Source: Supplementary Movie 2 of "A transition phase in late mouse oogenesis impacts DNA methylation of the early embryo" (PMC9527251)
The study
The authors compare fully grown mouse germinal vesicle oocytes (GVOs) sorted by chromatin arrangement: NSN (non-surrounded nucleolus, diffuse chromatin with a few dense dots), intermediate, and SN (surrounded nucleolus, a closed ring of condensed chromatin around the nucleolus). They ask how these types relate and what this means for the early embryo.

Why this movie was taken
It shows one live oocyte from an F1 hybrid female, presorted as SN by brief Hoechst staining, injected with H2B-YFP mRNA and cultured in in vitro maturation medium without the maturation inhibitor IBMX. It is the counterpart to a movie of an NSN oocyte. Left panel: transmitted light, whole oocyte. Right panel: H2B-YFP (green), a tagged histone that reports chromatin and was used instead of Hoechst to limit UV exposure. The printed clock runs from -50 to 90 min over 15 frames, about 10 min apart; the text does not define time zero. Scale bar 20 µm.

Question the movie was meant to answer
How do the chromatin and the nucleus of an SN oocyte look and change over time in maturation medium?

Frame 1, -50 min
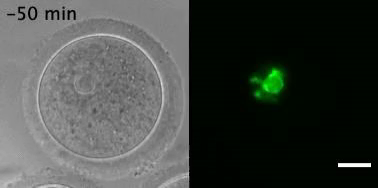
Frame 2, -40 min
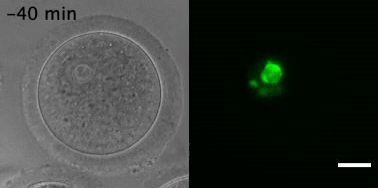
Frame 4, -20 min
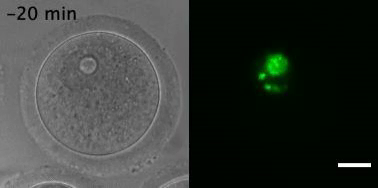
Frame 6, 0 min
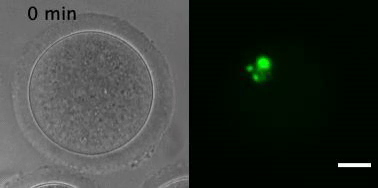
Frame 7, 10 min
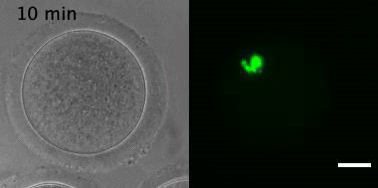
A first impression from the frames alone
The main chromatin body moves toward one cortical sector before and after nuclear breakdown. Seen: measured by eye against the oocyte outline, the shell centre lies about 25 µm from the nearest cortex at -50 min, about 19 µm at -10, 16-17 µm at 0-10, pauses until 30, then reaches about 11 µm by 50 and about 10 µm by 90. The sector stays roughly the same, with some early sideways movement. The notes treated these as separate small shifts; together they make a net outward travel of about 15 µm. Established: actin-based activity tends to centre the mouse oocyte nucleus, and spindle migration normally starts hours after breakdown. Inference: the oocyte may have a pre-existing asymmetric flow or bias that acts first on the nucleus and then on the chromosomes. This could preset the side of polar body extrusion. Alternatives are a nucleolus sliding inside a still nucleus before 0 min, or a slow roll of the oocyte seen in projection.

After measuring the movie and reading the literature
Egg chromosomes drift outward soon after nuclear breakdown
In one mouse egg whose nucleus sat off-centre, the nucleus kept its distance from the egg centre until it dissolved, and then the chromosomes were seen, in flat projection, to move toward the nearest edge within about 50 minutes.

What cannot be tested comes first. The movie is a 2D view of one SN oocyte, without actin, spindle or lamin markers, and stops long before division. The cause of any movement, its true depth and the side of polar body extrusion are all untested.

A mouse oocyte must bring its chromosomes to its edge before it casts off a polar body. This is normally late: a bipolar spindle at 3-4 h after nuclear breakdown, migration at 4-7 h. The first reader saw the main chromatin body travel about 15 µm toward one side from 50 min before to 90 min after breakdown, and proposed one bias acting first on the nucleus and then on the chromosomes.

The distances are right: 24.3 to 9.8 µm from the nearest cortex. But it is not one movement. Before breakdown the nucleus, outlined by chromatin at its rim, stays 14-16 µm from the oocyte centre and wanders sideways. The nucleolus and its shell shift inside it. An early outward push on the nucleus is therefore not supported.

After breakdown the whole chromatin group moves from 18.6 to 11.6 µm from the cortex in 50 min, and to 10.1 by 90 min, at a steady angle, whatever threshold or intensity cap is used. Part of this coincides with an 8.4 µm drift and a 7-9° turn of the oocyte, so some roll may contribute; the step at 30-40 min does not. From 40 min the cytoplasm under the cortex beside the chromatin becomes coarser (1.35 times), which suggests real nearness, but the effect is weaker in a deeper band, where one unrelated sector rises almost as much.

The NSN oocyte limits the claim. It too starts off-centre, yet its chromatin goes inward for 30 min before moving outward, and its cortex shows no such change. So direct outward travel is seen in 1 of 2 oocytes, and a final position nearer the cortex in 2 of 2. Before breakdown its chromatin centroid also drifts by up to 5 µm and back, so only the one-way total in the SN oocyte stands out, not its single steps.

The paper does not report this; Fig. 4c stops at breakdown. The nearest paper opened states the rule that the spindle goes to the closest cortex, with the imbalance set by off-centre assembly; chromatin near the cortex is known to remodel it at a distance. What is left as new is early timing in one oocyte. 3D imaging through polar body extrusion, sorted by nuclear offset, would settle it.

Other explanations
Roll of the oocyte seen in projection, as main cause after 0 min: about 20-25%. For: between -10 and 20 min the oocyte drifts 8.4 µm and the zona turns about 7-9° on screen, just when 5.5 µm of the outward travel occurs; a slow roll inside the zona cannot be excluded, since granule correlations were at chance in most steps. Against: drift and outward steps correlate only 0.30; 30-40 min has 3 µm outward with 0.7 µm drift; from -10 min the chromatin angle in the zona frame stays at 117-123°; local cortical change.

One flow or bias pushing first the nucleus and then the chromosomes (the reader's idea): about 10%. Against: no outward nuclear movement before 0 min. For a later flow: granules near the chromatin shift outward 2.2 µm at 30-40 min (11 patches), but far patches also shift 1.3 µm (5 patches), and at -40 to -30 near patches shift inward 3.4 µm, probably the nucleus itself.

Uneven gathering of chromatin at breakdown without transport: explains part of 0-10 min; as sole cause about 10%, because the leading edge itself advances by 5-8 µm.

Focus change making the cortex look coarser: not excluded for the texture result, about 30%; it would not move the centroid.

Threshold or saturation artefact: below 5%.

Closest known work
Nearest: PMC8077531 (opened by passages). It states that the mouse MI spindle goes straight to the closest cortex (citing Verlhac 2000), that the force imbalance starts from slightly off-centre spindle assembly, and that F-actin can off-centre chromosomes without microtubules. Same: off-centre start sets the side. Differs: a bipolar spindle, at about 3.6 h after breakdown. Left as new: only the early timing (most of the travel by 50 min) in one oocyte with an eccentric nucleus.

PMC6168559 (opened): bipolar spindle at 3-4 h, migration at 4-7 h; the GV, hence the spindle, is often off-centre in follicle-enclosed mouse oocytes.

PMC6959240 (opened): FMN2-dependent first movement, then Ran-GTP/Arp2/3 streaming once chromatin is close enough to the cortex. Suggests a reason for early arrival; that case is not measured in the passages read.

PMC7054987 (opened): actin activity centres nuclei and droplets, about 4 times slower in meiosis I, while chromosomes go the other way.

PMC3690527 (opened): chromatin remodels nearby cortex at a distance; no cortical Cdc42 activity at GVBD+5 h with a central spindle.

Yi et al. 2013 was looked for and not readable; it may contain this case.

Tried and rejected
Whole-chromatin centroid in a check (included the scale bar; redone). Automatic nucleolus fit in frame 1 (false ring). Angular correlation of cytoplasm rings for roll (close to chance). Granule tracking against a null from frames at least 5 apart (99th percentile 0.37): too few valid patches in most steps to map flow. Outline residuals of 3-4 µm in isolated sectors are edge-finding jumps and were ignored. Drift against outward steps: r = 0.30, not decisive. An earlier statement that the NSN nucleus shows no sustained outward trend was too strong: it goes 5.1 µm outward over 60 min, then back. The texture result as a firm marker of cortical nearness was downgraded after a check.

